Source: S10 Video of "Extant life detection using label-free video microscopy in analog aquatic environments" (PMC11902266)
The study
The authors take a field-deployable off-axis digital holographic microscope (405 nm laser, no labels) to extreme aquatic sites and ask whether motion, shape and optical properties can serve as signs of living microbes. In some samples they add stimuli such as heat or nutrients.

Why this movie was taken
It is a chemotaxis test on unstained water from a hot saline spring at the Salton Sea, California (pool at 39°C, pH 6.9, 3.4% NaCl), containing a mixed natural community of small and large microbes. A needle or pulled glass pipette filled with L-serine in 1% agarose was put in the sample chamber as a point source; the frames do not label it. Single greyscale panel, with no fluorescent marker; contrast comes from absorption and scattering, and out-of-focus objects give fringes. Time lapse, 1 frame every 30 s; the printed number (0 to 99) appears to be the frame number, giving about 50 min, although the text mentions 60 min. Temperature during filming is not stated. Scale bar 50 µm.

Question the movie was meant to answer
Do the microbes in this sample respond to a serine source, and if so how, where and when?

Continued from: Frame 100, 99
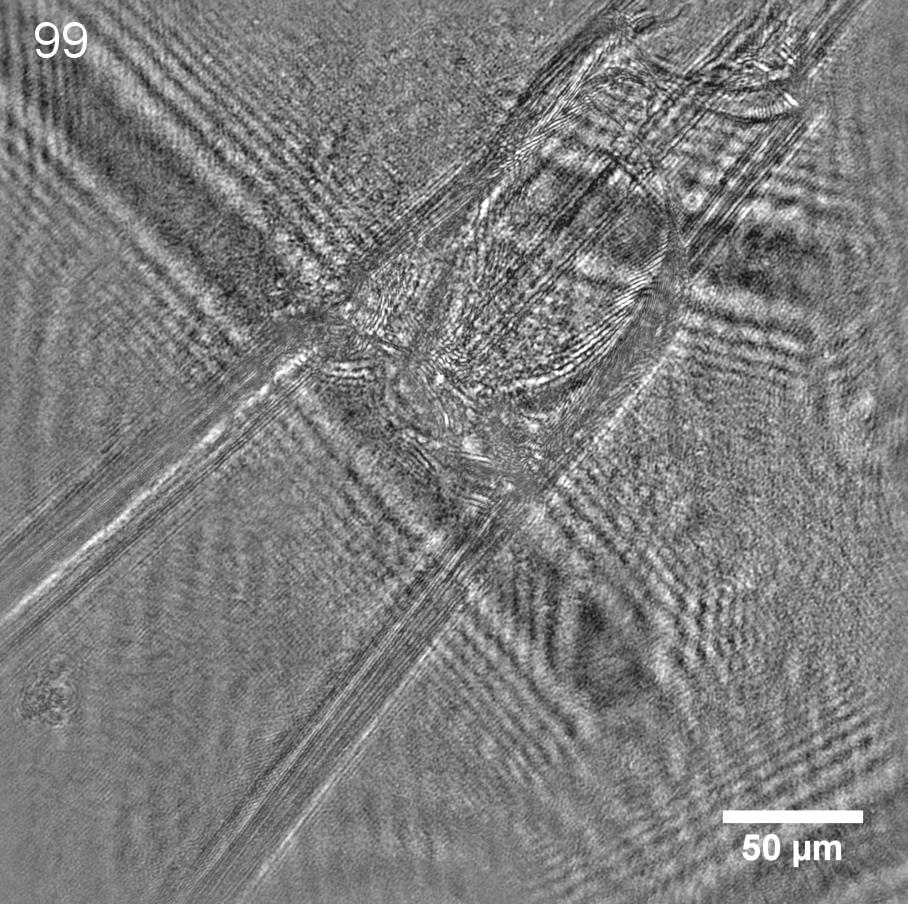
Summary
A wild spring community meets serine diffusing from a glass-held agarose source, and two groups behave differently. Small cells, seen only as grain that changes between frames, probably form a loose cloud centred on the junction of shank and bulb, possibly the opening. It is there from the first frames, about twice as strong as along the shank. Outside the upper shoulder it strengthens by roughly 10–15% by clock 16–22 (8–11 min), then stays level to the end. It falls to about half some 65 µm from the upper wall and fades near 100 µm, with a weaker patch outside the lower wall. It never forms a tight layer. Cells swimming with a bias up a shallow gradient, while exchanging with open water, could maintain it.

Long bodies, probably filaments or needle-shaped cells, glide past from the first minutes at about 1.3–3 µm/s. They cross, reverse along their own axes (clock 3–8, 57, 73) and sometimes rest for minutes near the source (5–15, 34–41, 38–52), then leave. Their varied directions favour self-propulsion over flow. The glass and granular clump drift together by about 19 µm.

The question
The movie answers partly. Small cells probably respond by gathering loosely around the junction. Because the cloud exists at the start, the onset was missed; only a modest early rise is seen. The cloud moves with the drifting glass and is absent along the shank walls, so optics or wall scatter alone explain it poorly. The long gliders show no demonstrated response: they visit and rest, but also rest elsewhere, and leave.

Attraction to serine is not proven. There is no serine-free agarose control; Salton Sea films from this study at 22, 30 and 42 °C show no comparable cloud, but contain no blank glass source. Slowing or trapping at surfaces, or particles leaking from the agarose, could contribute. At one frame per 30 s, the swimming bias that defines chemotaxis cannot be followed in single small cells.

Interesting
1. Long gliders reverse along their own axis and vary from about 100 to over 400 µm in visible length. This could mean filamentous gliding bacteria whose chains break or grow; chain-forming diatoms are an alternative. The speeds match the 1–3 µm/s commonly recorded for gliding filaments (PMC4561352), and the study's 42 °C film shows a long, curved body. Motility is fairly sure, identity is not. Faster in-focus imaging, pigment autofluorescence and sequencing of picked filaments would test it.

2. The small-cell cloud reaches a plateau within about ten minutes and is stronger outside the upper shoulder. Serine might leak mainly there, or cells might avoid the highest serine or low oxygen created by crowding. My confidence is low. Dye-loaded agarose, oxygen sensing, a range of serine doses and blank agarose, filmed from the moment of insertion, would separate these.

3. The granular clump stays beside the source for 50 minutes without obvious growth or dispersal. It may be an attached microcolony or simply mineral; I cannot tell. DNA staining, Raman spectroscopy and longer recording with nutrients would distinguish them.

